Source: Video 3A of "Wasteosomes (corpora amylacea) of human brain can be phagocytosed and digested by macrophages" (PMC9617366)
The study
The authors purify wasteosomes (corpora amylacea, polyglucosan granules of the ageing human brain) from post-mortem human ventricular cerebrospinal fluid, add them to cultured macrophages derived from the human THP-1 cell line, and film the two together.

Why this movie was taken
It belongs to a set in which the wasteosomes' own proteins are labelled, rather than an added lectin or their carbohydrates. Green is CFDA-SE, a vital tracer loaded into the THP-1 macrophages. Red is AF555 NHS ester, an amine-reactive dye bound to wasteosome proteins; red and green signal together appear yellow. The bright round orange-yellow body is the wasteosome. Single panel, live confocal imaging at 37 °C with a 40x oil objective, one frame about every 2 min; the printed clock runs from 0 to 848 min. Three Z planes were recorded per field; how they are displayed here is not stated. No scale bar is shown.

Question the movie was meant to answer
How do the macrophages behave around the wasteosome over time, and where is the red protein label found during the recording?

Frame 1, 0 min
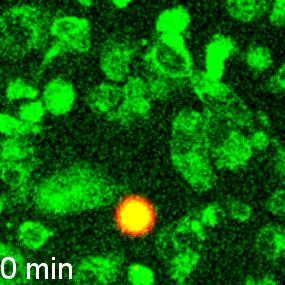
The system pairs THP-1-derived macrophages, professional phagocytes, with one wasteosome, a polyglucosan granule in which ageing brain cells store waste and which can reach the cerebrospinal fluid. Macrophages normally bind a target through surface receptors, extend actin-driven membrane around it, and deliver it to acidifying phagosomes for digestion. This wasteosome is about as wide as a rounded macrophage, so engulfing it would be demanding, and the cells might instead gather around it or remove material from its surface. Because AF555 is bound to wasteosome proteins, its later position can show whether they stay on the granule or pass to cells, though not whether the polyglucosan is degraded.

At the start, the macrophages are intact enough to retain CFDA-SE, which intracellular esterases convert and trap on proteins. They range from bright, rounded cells to dim, spread ones with dark interiors, probably nuclei or vacuoles. The wasteosome is smooth and round, and no macrophage visibly encloses it. One elongated macrophage tapers to its edge, possibly already touching it. Nearly all AF555 is on the granule; faint specks in a couple of distant cells set a baseline. The overlapping signal in its core cannot be read as macrophage cytoplasm, since spectral bleed-through or autofluorescence could produce it.

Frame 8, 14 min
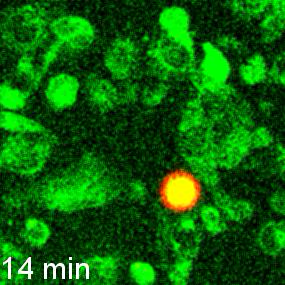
The wasteosome is changing partners: it moves a little more than its own diameter away from the tapering macrophage and comes to rest against the group of spread macrophages on the other side. It has no motility of its own, and nearby cells do not shift with it, so stage drift is unlikely. It must be pushed, pulled or carried by fluid. Its path is uneven, with a small backward step near 12 min, which suggests a loose hold rather than firm capture.

Meanwhile, the nearest macrophage in that group narrows and extends a process past the granule, which lies close beside it from about 10 min. Actin-driven protrusion, then traction through adhesion receptors, could draw the granule in, but no labelled process clearly grips it. The possible early contact with the tapering macrophage, if real, did not hold.

The wasteosome stays round and unenclosed, and AF555 remains on it, with no clear transfer to the macrophages.

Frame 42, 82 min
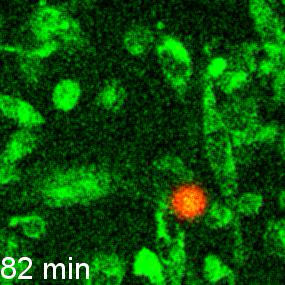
The wasteosome changes partners again, this time possibly because a macrophage pulls it. Until about 70 min it stays near the same spread macrophage, which draws out into a long spindle beside it without enclosing it. Meanwhile, a macrophage on the opposite side sends a process toward the granule. By 82 min the granule has moved almost its own diameter toward that cell, which now flanks it with one arm, while a dim macrophage lies close on another side. Actin-driven extension followed by retraction would explain this, though pushing or fluid flow remain possible. Other macrophages crowd and disperse far from the granule, so proximity alone does not prove attraction.

The granule also dims abruptly and looks smaller, in both channels, while most cells keep their CFDA-SE signal. It was probably shifted or tilted out of the focal plane as it was displaced; such a rapid loss need not mean digestion. No AF555 is evident inside the macrophages, and engulfment is not shown.

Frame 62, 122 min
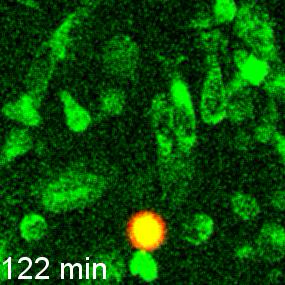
The wasteosome changes macrophages a third time, again without being engulfed. It slips between the two arms of the fork-shaped cell at 84–86 min, and by 88 min it has moved about 1.7 diameters, to overlap a bright, compact macrophage, while the fork-shaped cell shifts the opposite way and then migrates off to join another macrophage. That weakens my suggestion that this cell was reeling the granule in. It may instead have carried the granule rearward over its surface, on retrograde actin flow, and shed it at its trailing end; fluid flow is still possible.

The overlap is gone by 102 min, and the compact macrophage emerges with no visible AF555, so the granule probably lay above or below it. From 108 min the granule swings about a quarter turn around this nearly stationary cell at an almost constant distance, as if loosely tethered or rolling on adhesion receptors. About half of that turn comes in one step at 120–122 min, away from a round macrophage that had come up to its other side, so a push could have helped.

The granule regains full brightness by 84 min, dims again from 86 min and has recovered by 122 min. Repeated, reversible changes support a focal cause for the dimming at 82 min rather than digestion.

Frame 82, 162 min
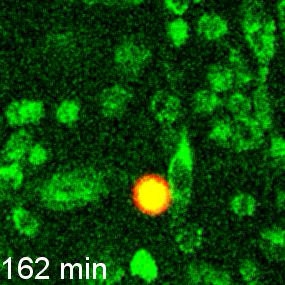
A migrating spindle macrophage now takes the wasteosome away from the compact macrophage, again without engulfing it. The spindle cell advances with a broad, thin lamella in front and its dense, tapered end behind. The lamella reaches the granule by about 136 min, and a gap opens between the granule and the compact cell, which stays put, so any tether there was weak. A dim, rounded macrophage also lies close against the granule until about 148 min, so the spindle cell is not its only contact.

From 136 to 162 min the granule and the spindle cell travel in opposite directions: the cell body moves forward while the granule moves about 0.6 of its diameter toward the cell's rear, more than half of it in one step at 146–148 min, ending beside the dark oval that is probably its nucleus. This opposed motion, starting around lamellar contact, supports adhesion to the cell surface and rearward transport on retrograde actin flow, although flow alone would be expected to act more steadily. Active pulling, a push from the rounded macrophage and fluid flow remain possible.

The granule keeps its size and smooth outline, no cup of CFDA-SE-labelled cytoplasm surrounds it, and AF555 is still confined to it, with none evident in the contacting cell.

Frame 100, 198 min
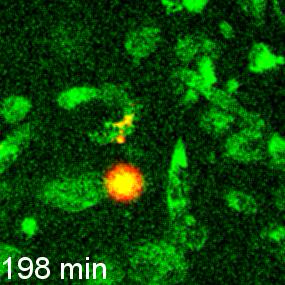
AF555-labelled material now appears in or on a macrophage, the first clear sign that wasteosome protein lies away from the main granule. A small, dim macrophage comes toward the granule from about 176 min, with a faint AF555 speck at its trailing side at 178 min. None is visible at 180 min, but from 182 min what is probably the same cell carries a bright spot on the edge facing away from the granule, and by 198 min it is irregular and holds several beads and an elongated cluster. Label at the rear of an arriving cell favours earlier cargo coming into focus, rather than protein just stripped from this granule. Surface nibbling, with fragments gathered into endosomes or phagosomes, or uptake of free labelled debris remains possible, but no detachment is seen.

The spindle macrophage moves the granule to near its tapered rear by 168 min, then the granule slides back and leaves by 198 min to rest against a large spread macrophage. This reversal weakens my case for steady retrograde transport. The granule is dimmer but nearly keeps its diameter, so focus could explain the dimming; it remains unengulfed.

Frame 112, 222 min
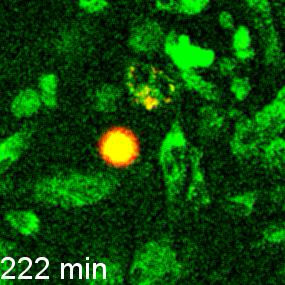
The macrophage carrying AF555-labelled material probably holds it inside, in endosomes or phagosomes. Between 198 and 222 min its elongated cluster spreads into many small spots around a dark centre, probably the nucleus or a large vacuole, with the largest clump on the side facing the granule. The spots travel with the cell as it moves away, so free debris is unlikely, though material stuck to its surface is not excluded. The spreading could reflect phagosome fission and transport along microtubules, or the cell flattening into focus. Their source is still unproven: no piece leaves the granule, and autofluorescent lysosomes could contribute to the signal in both channels.

The wasteosome leaves the large spread macrophage and follows the departing cell by about one diameter, swerving sideways around 206–210 min but keeping a similar gap. A thin, dim process might tether it, but none is clearly resolved. Its brightness recovers, supporting focus as the cause of the earlier dimming; it remains round and unengulfed.

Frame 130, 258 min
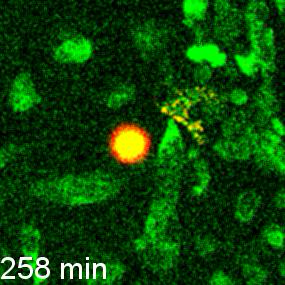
The macrophage carrying AF555-labelled material keeps its cargo as it migrates and remodels, which strengthens the case that the cargo is internal. Its spots surround a dark oval, probably the nucleus, then stretch with the cell around 240 min, partly as a thin line along one margin, and by 258 min spread into a branched network. A faint lamella beyond them holds little AF555. Endosomes or phagosomes moving on microtubules and squeezed around the nucleus would behave this way, though material stuck to the membrane could also be swept along.

A compact, CFDA-SE-bright body, perhaps a small macrophage or a lobe of a cell, appears beside the loaded cell at about 228 min, apart from the spindle macrophage. It moves toward the spindle cell, links with its tip by 234 min as a narrow bridge, and is drawn into or lost behind the tip by 240 min. It could be the out-of-focus end of a spindle-cell process being withdrawn, but no outgrowth is seen. The spindle cell comes close to the loaded cell again afterward but gains no evident AF555, so transfer between macrophages is not shown.

The wasteosome shifts less than half its diameter toward the spindle cell and drifts slightly back, while the loaded cell moves about a full diameter. That weakens my tether suggestion. The granule remains unengulfed, with no visible loss of size.

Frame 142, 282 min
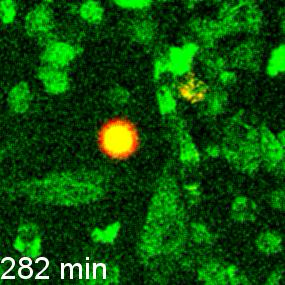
The macrophage carrying AF555-labelled material contracts from a spread shape into a compact one without losing its cargo. Its spots close around a dark oval, probably the nucleus, by 262-270 min, then bunch to one side and draw into a tight cluster by 278-282 min. Endosomes or phagosomes gathered near the nucleus as the cell withdraws its lamella would look like this, and it further favours internal cargo. The smaller labelled area probably reflects packing or a change of focus rather than digestion.

A bright, narrow macrophage pushes past the loaded cell at 262-266 min, with a few AF555 spots on its far side. It separates carrying no evident AF555, so the spots probably sat in an overlapping arm of the loaded cell. By 278 min it is clearly apart from the spindle cell, so the pointed tip I assigned to that cell at 258 min was probably this neighbour.

The wasteosome barely moves until 278 min, then shifts about a quarter diameter away from the loaded cell. Unengulfed and undiminished, it has no clear macrophage contact.

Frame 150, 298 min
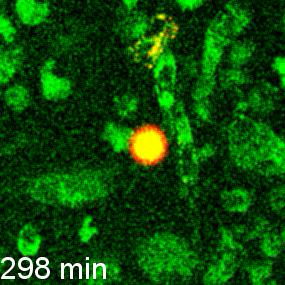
The macrophage carrying AF555-labelled material crosses its bright, narrow neighbour and keeps its cargo. At 284 min its spots lie on one side; by 290 min they appear on both sides of the neighbour, and by 296-298 min they have regathered beyond it as a clump and branching strings. The cell has probably pushed a thin lamella over or under the neighbour, then moved its endosomes or phagosomes through. AF555 at the neighbour's tip at 292 min was probably overlap, because the neighbour separates with no evident label; transfer is again not shown.

Meanwhile, a macrophage leaves its paired cell, at first trailing a thin tether, and crawls about two granule diameters to the wasteosome, reaching its edge by about 294 min. This could be chemotaxis, but a single approach may be chance. The granule moves about three-quarters of its diameter away from this cell. About half of that path precedes contact; the rest, at 294–298 min, follows it with the cell close behind, so pushing could explain that part only. The granule remains round, unengulfed and undiminished.

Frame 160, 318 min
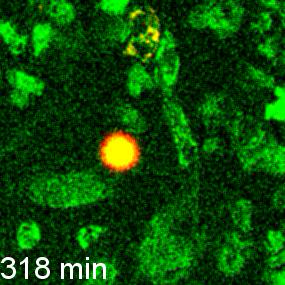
The macrophage that reached the wasteosome treats it as an obstacle or brief foothold, not a meal. It crawls around about a quarter of the granule's edge by 304 min, then thins and leaves toward the two narrow macrophages by 308 min. It is lost among them; the compact cell beside the upper one at 318 min may be the same cell re-emerging. Leaving within about 12 min weakens my chemotaxis suggestion.

The granule first shifts opposite to the cell's travel, then reverses as the cell departs. Rearward traction followed by drag through weak adhesions would fit, as would simple pushing. Between 314 and 318 min it moves over half its diameter away from the narrow cells with no gripping process visible; a dim macrophage nearby or fluid flow could be responsible. It stays round and unengulfed.

The loaded macrophage keeps its AF555 cargo, which stretches around 308 min and regathers as clumps around dark spaces, probably the nucleus or vacuoles. The visiting cell shows no evident AF555, so brief contact with the granule did not visibly transfer protein.

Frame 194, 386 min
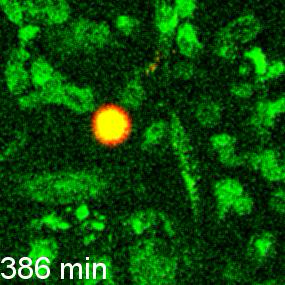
The macrophage carrying AF555-labelled material makes a round trip across its narrow neighbours with its cargo, then nearly all of that signal disappears. Its spots reach the far side by 340 min, stretch into a network around dark spaces by 352 min, fade to a streak at 370 min and are back as a tight clump by 374 min, as internal vesicles in a cell that spreads, retracts and shifts in depth would be. By 386 min only a few specks remain, on the side nearer the granule. Having faded and returned once, the signal is probably leaving the focal plane again rather than being digested; dispersal or expulsion is not excluded. The bright macrophage touching the cell at 340 min gains no evident AF555.

The wasteosome barely moves until 364 min, when a thin process of a dim macrophage reaches its edge. At 368 min it dims abruptly in both channels while shifting away from that process, and it is bright again by 370 min, as a granule briefly tilted or lifted out of focus would be. By 386 min it lies over half its diameter from its starting place, toward a chain of spread macrophages whose tip reaches its edge. Pulling or pushing is possible. It remains unengulfed and undiminished.

Well away from it, CFDA-SE-bright macrophage material separates into small bodies, perhaps apoptotic fragmentation or lobes with unseen connections.

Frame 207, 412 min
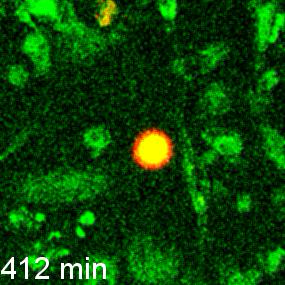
The macrophage carrying AF555-labelled material probably kept its cargo. The signal is absent at 390 min, but a compact spotted cluster reappears less than a granule diameter away by 394 min, then stretches and regathers while moving away from the wasteosome. If it is the same cell, its earlier fading was focal rather than digestion or expulsion. The spindle macrophage also shows faint AF555-like specks at about 390–398 min, while it is clear of the granule; small cargo, autofluorescent lysosomes or bleed-through could give these.

The wasteosome breaks from the macrophage chain by 390 min, moving over half its diameter away, and the chain then withdraws. It reverses toward the spindle macrophage by 400 min and pauses. At 408 min a dim macrophage emerges at its trailing side; by 412 min the two have moved apart, the granule by half its diameter. That cell may have crawled beneath it and pushed it off, though fluid flow is possible. The granule remains unengulfed and undiminished.

The CFDA-SE-bright bodies gather into a lobed mass at 394–400 min, then separate again. This weakens my apoptosis suggestion and favours lobes of living cells with connections out of focus.

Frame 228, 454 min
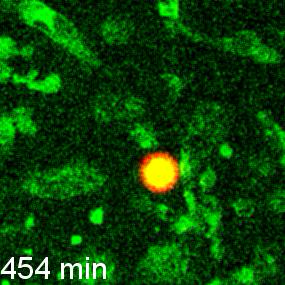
The spindle macrophage now engages the wasteosome along its flank, again without engulfing it. Its tip reaches the granule's edge by about 418 min, and the granule moves about half its diameter along the cell's axis, beyond the tip, by 432 min. The tip seems to thicken at 426–432 min, but a small, rounded macrophage then parts from it, so this was probably overlap; that cell moves around the granule and lies close against its other side by about 446 min. Between 432 and 440 min the granule reverses by nearly a diameter, then creeps on until the spindle cell lies against its side. Adhesion to the process and actin-driven traction could draw it back; pushing by the small macrophage is equally possible.

AF555 along the contact at 448 min is probably overlap with the granule's rim, and the granule keeps its size. A separate small spot, with AF555 and CFDA-SE signal, sits beside the spindle cell away from the granule by 432 min and persists. The loaded macrophage leaves the field by about 426 min, so the fate of its cargo can no longer be followed.

The CFDA-SE-bright bodies stay small, compact and mostly separate, which partly revives my apoptotic fragmentation suggestion.

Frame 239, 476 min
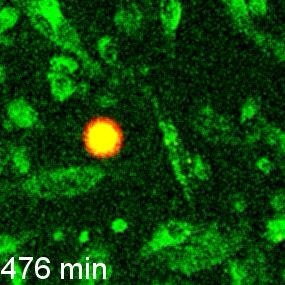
The wasteosome changes partners again, passing from the spindle macrophage to a smaller macrophage that seems to tow it briefly. By 458 min this cell's process reaches the granule's opposite edge, and the granule parts from the spindle cell, which stays put, so their hold was weak. Between 464 and 472 min the granule moves more than one and a half diameters behind the retreating cell material, then slips back over half a diameter and separates. Adhesion with actomyosin-driven retraction, followed by detachment, would fit, though fluid flow is possible.

At 462 min the granule nearly vanishes in both channels while nearby cells stay visible, recovers within 2 min, and dims again at 466 min before recovering by 468 min. It was probably lifted or sunk out of focus twice as it was moved, which strengthens the focal reading at 82 min. It remains unengulfed.

The small spot with AF555 and CFDA-SE signal beside the spindle cell persists throughout, near a small neighbour, and drifts the way the spindle cell does. It was there before the two lay flank to flank, so that contact did not create it; protein taken up earlier, other cargo or an autofluorescent lysosome is possible, and its owner and source are unresolved.

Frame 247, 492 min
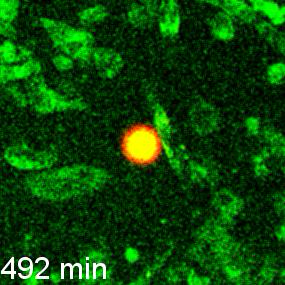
The wasteosome returns to the spindle macrophage, which it left near 458 min, and again comes to lie along that cell's flank rather than inside it. It first settles near the tip of the large spread macrophage by 478 min and moves little until 486 min, then crosses about 0.7 of its diameter within 4 min. The spindle cell shifts only slightly toward it and shortens by 492 min, with no bridging process visible beforehand. A thin, unlabelled-looking tether pulled by actomyosin is possible, but fluid flow or a push fits equally well. A macrophage behind the granule sends out a tapering process that stops well short, so it is not the pusher seen here.

The small AF555 spot beside the spindle cell was there before this contact, so this contact did not produce it. The spot shifts with the spindle cell more than with the small neighbour, which tentatively makes the spindle cell its owner. The granule keeps its size and brightness.

Of the compact CFDA-SE-bright bodies, only one clearly remains; clearance by phagocytes or loss of focus could explain this.

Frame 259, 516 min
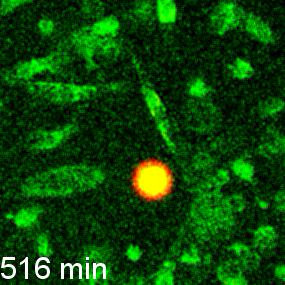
The spindle macrophage crawls out from beside the wasteosome, which slides back to its tail and comes free, still unengulfed. The granule stays against its flank until about 504 min. By 512 min it has moved a third of its diameter rearward, while the cell body advances the other way and the trailing process shortens. As at 136–162 min, this opposed motion fits weak adhesion with rearward surface transport, or the cell simply slipping past. After 512 min the granule moves 0.7 of its diameter within 4 min, nearly all of it at 514–516 min, while the tail tip hardly moves, so retraction did not drag it; fluid flow or a push is likelier.

Faint AF555-like streaks show along the spindle cell at 512 min and remain at 516 min, after separation, so rim overlap cannot explain them all. Most brighter macrophages lack them, though one near the field's edge has a weaker patch, so simple CFDA-SE bleed-through is unlikely but not fully excluded. Similar faint specks were present at 390–398 min, so this contact need not be their source; acquired protein or autofluorescent lysosomes are possible. The earlier AF555 spots sit on a small looped structure beside this cell at 496 min, which disappears by 508 min. It may be a lobe the cell withdrew, but merging is not shown.

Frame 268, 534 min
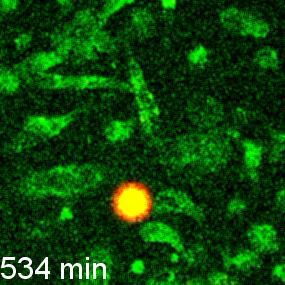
The wasteosome meets several macrophages over this interval, and none holds or engulfs it. Until 532 min it shifts only about a quarter of its diameter, although a dim spread macrophage advances to its edge by 522–524 min and smaller cells arrive on another side. A brighter macrophage migrates toward it with a broad front at 528 min, then rounds up. The granule next jumps about 0.8 of its diameter within 2 min, past the end of a dim small macrophage to lie close to both small cells, which hardly move. Brief adhesion and pulling through a thin, unseen process could do this. A push from the compact macrophage near its opposite side at 532 min, or fluid flow, fits equally well.

The spindle macrophage shortens its tail and broadens, yet keeps faint AF555-like specks well away from the granule, supporting cell-associated material. A narrow neighbour's process reaches it by about 528 min without evident transfer. Autofluorescence remains possible, and the granule keeps its size.

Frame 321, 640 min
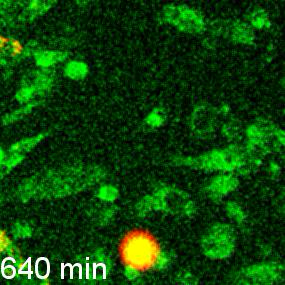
Macrophages keep handling the wasteosome, moving it faster and farther than before without engulfing it. It covers over a diameter by 552 min, another 1.6 into a macrophage cluster by 588 min, and about 1.3 back by 604 min. There, macrophages touch or overlap it on several sides, yet it is 1.6 diameters away by 622 min and moves about 1.5 again by 640 min, ending 0.8 from where it lay at 604 min. The large spread macrophage stays in place, excluding stage drift. Short-lived adhesion with pulling or pushing fits, but so does fluid flow, since no one cell travels with it.

The granule stays dim and looks small from about 570 to 596 min, its longest such episode, while CFDA-SE-labelled cytoplasm crosses or borders its disc without forming a closed ring. It is bright again at 600 min, nearly vanishes at 622–624 min and recovers by 640 min, so it was probably lifted out of focus, perhaps over cell bodies, rather than digested. Engulfment out of focus cannot be ruled out for the long episode, but the granule emerges whole.

Strong clustered AF555 enters along the field's edge from about 606 min, coming within about 1.5 granule diameters of the wasteosome at 622–626 min, and a second cluster appears well away from it from 636 min. This probably means at least two cells carry labelled protein. One could be the loaded macrophage returning; cargo from another wasteosome is also possible. The spindle macrophage can no longer be followed confidently.

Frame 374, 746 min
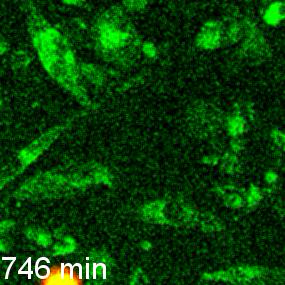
At least two macrophages probably carry AF555-labelled material, and they keep remodelling it as they move. The upper cluster enlarges around a dark space by 658 min and stretches into a thin strand by 676 min, while a separate lower cluster opens into a ring. Endosomes or phagosomes squeezed around a nucleus or vacuole would look like this. Both fade to specks at 692 min and brighten again within about 4 min, so the fading was probably focal rather than digestion. The lower material reappears beside the large spread macrophage at 694 min, draws out as a strand past its end, and comes up against the upper cluster by 704–706 min; the two are then distinct side by side at 710 min. They are therefore probably two cells meeting, although neither was followed without a gap and exchange between them is not shown. One moves out at the field's edge and the other fades; by 728 min only an edge speck remains, then nothing. Bright macrophages nearby lack AF555, which argues against bleed-through and shows no evident transfer.

The wasteosome moves about 0.8 diameter to the field's border by 658 min and leaves by 676 min. A similar granule, probably the same one, is partly back by 710 min, about two diameters along that border, then barely shifts. The large spread macrophage stays put, excluding stage drift; cell handling or fluid flow remains possible.

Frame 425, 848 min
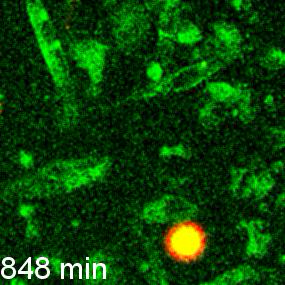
A macrophage carrying AF555-labelled material reappears near the field's edge by 764 min and migrates inward. Its cargo forms a ring around a dark oval at 796 min, probably the nucleus, then an open loop at 814 min and a thin, hooked strand beside a narrow macrophage at 832 min. Vesicles squeezed around the nucleus as the cell elongates would look like this. By 848 min the strand is gone and its neighbours show no evident AF555; loss of focus is likelier than digestion, and transfer is not shown. A separate edge signal at 832 min supports a second carrier.

The wasteosome stays near the border until 796 min, moves about two diameters by 814 min, more than half of it at 806–808 min, and rests at a spread macrophage's tip by 832 min. It then moves about 1.6 diameters to that nearly stationary cell's flank, most of it in one step at 842–844 min. Such jumps between rests suit sudden release, a push or fluid flow better than steady rolling on weak adhesions. At the end it remains round and unengulfed, with the width it had at the start and still strongly AF555-labelled; its core is saturated in the display, so a small loss of surface protein would not show. The source of the macrophages' cargo is unproven.

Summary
THP-1 macrophages repeatedly contact a polyglucosan wasteosome about as wide as a rounded cell, but none is seen to engulf it over 848 min. Phagocytes bind targets through surface receptors and wrap them in actin-driven membrane; here contacts seem to stop at weak adhesion. The granule passes between cells at 14, 82, 122 and 162 min, at times moving opposite to a crawling cell (136–162 and 504–512 min). Rearward actin flow or slipping past could explain this; fluid flow may explain its free jumps. Dimming at 82, 368, 462, about 570–596 and 622–624 min reverses each time, so it was probably focal. The granule leaves the field by 676 min, and probably the same one returns by 710 min and ends with the width it had at the start.

AF555-labelled material appears with a nearby macrophage at 178–182 min, then spreads, stretches around a dark oval and regathers as the cell migrates until about 426 min, like endosomes or phagosomes. Further AF555-bearing macrophages enter near the field's edge from about 606 and 636 min.

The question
The movie answers partly. Macrophages crawl past, flank, and perhaps briefly push, pull or tow the wasteosome, then leave; no enclosing cup or loss of size is seen (162, 492, 848 min). The granule stays strongly AF555-labelled whenever it is in view and focus, but its core is saturated in the display, so a small loss of surface protein would not show. From 182 min, AF555 also lies clearly in or on a macrophage, and its movement with that cell through 318 min favours internal cargo. It first shows at the rear of that cell as it approaches, on the side away from the granule, which favours cargo acquired earlier and coming into focus. At least two carriers are likely by 640–746 min. Detachment from this granule is never seen, so the cargo's source, and whether it includes polyglucosan, remain unknown. Displayed focus also limits any claim about engulfment or digestion, especially at 570–596 min.

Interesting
1. The loaded macrophage may have nibbled protein from the granule, or eaten debris or another wasteosome. Internal cargo is fairly likely; this granule as source is uncertain, and the label's first appearance at the far side of the arriving cell gives it no direct support. Separate dyes on protein and polyglucosan, LAMP1 staining, a pH-sensitive dye, full Z-stacks and unlabelled-wasteosome controls for autofluorescence would help.

2. AF555 uptake is uneven: several macrophages touch the granule or the loaded cell without evident gain (298, 318 and 340 min), and a spindle macrophage shows only faint specks, present at 390–398 min before its later contacts with the granule. This could reflect differences in receptors, activation or access. I am moderately confident in the pattern, not the cause; autofluorescence could give the faint specks. Quantifying uptake per cell against contact time, with receptor staining and blocking, would test it.

3. The granule moves opposite to crawling macrophages, suggesting adhesion too weak to complete a phagocytic cup, perhaps because of target size or sparse opsonins. Opposed motion is clear at 136–162 min, about 0.6 of a granule diameter, but its mechanism is uncertain. LifeAct imaging, myosin or Arp2/3 inhibition, opsonized and smaller wasteosomes, and tracer beads for flow would separate these explanations.

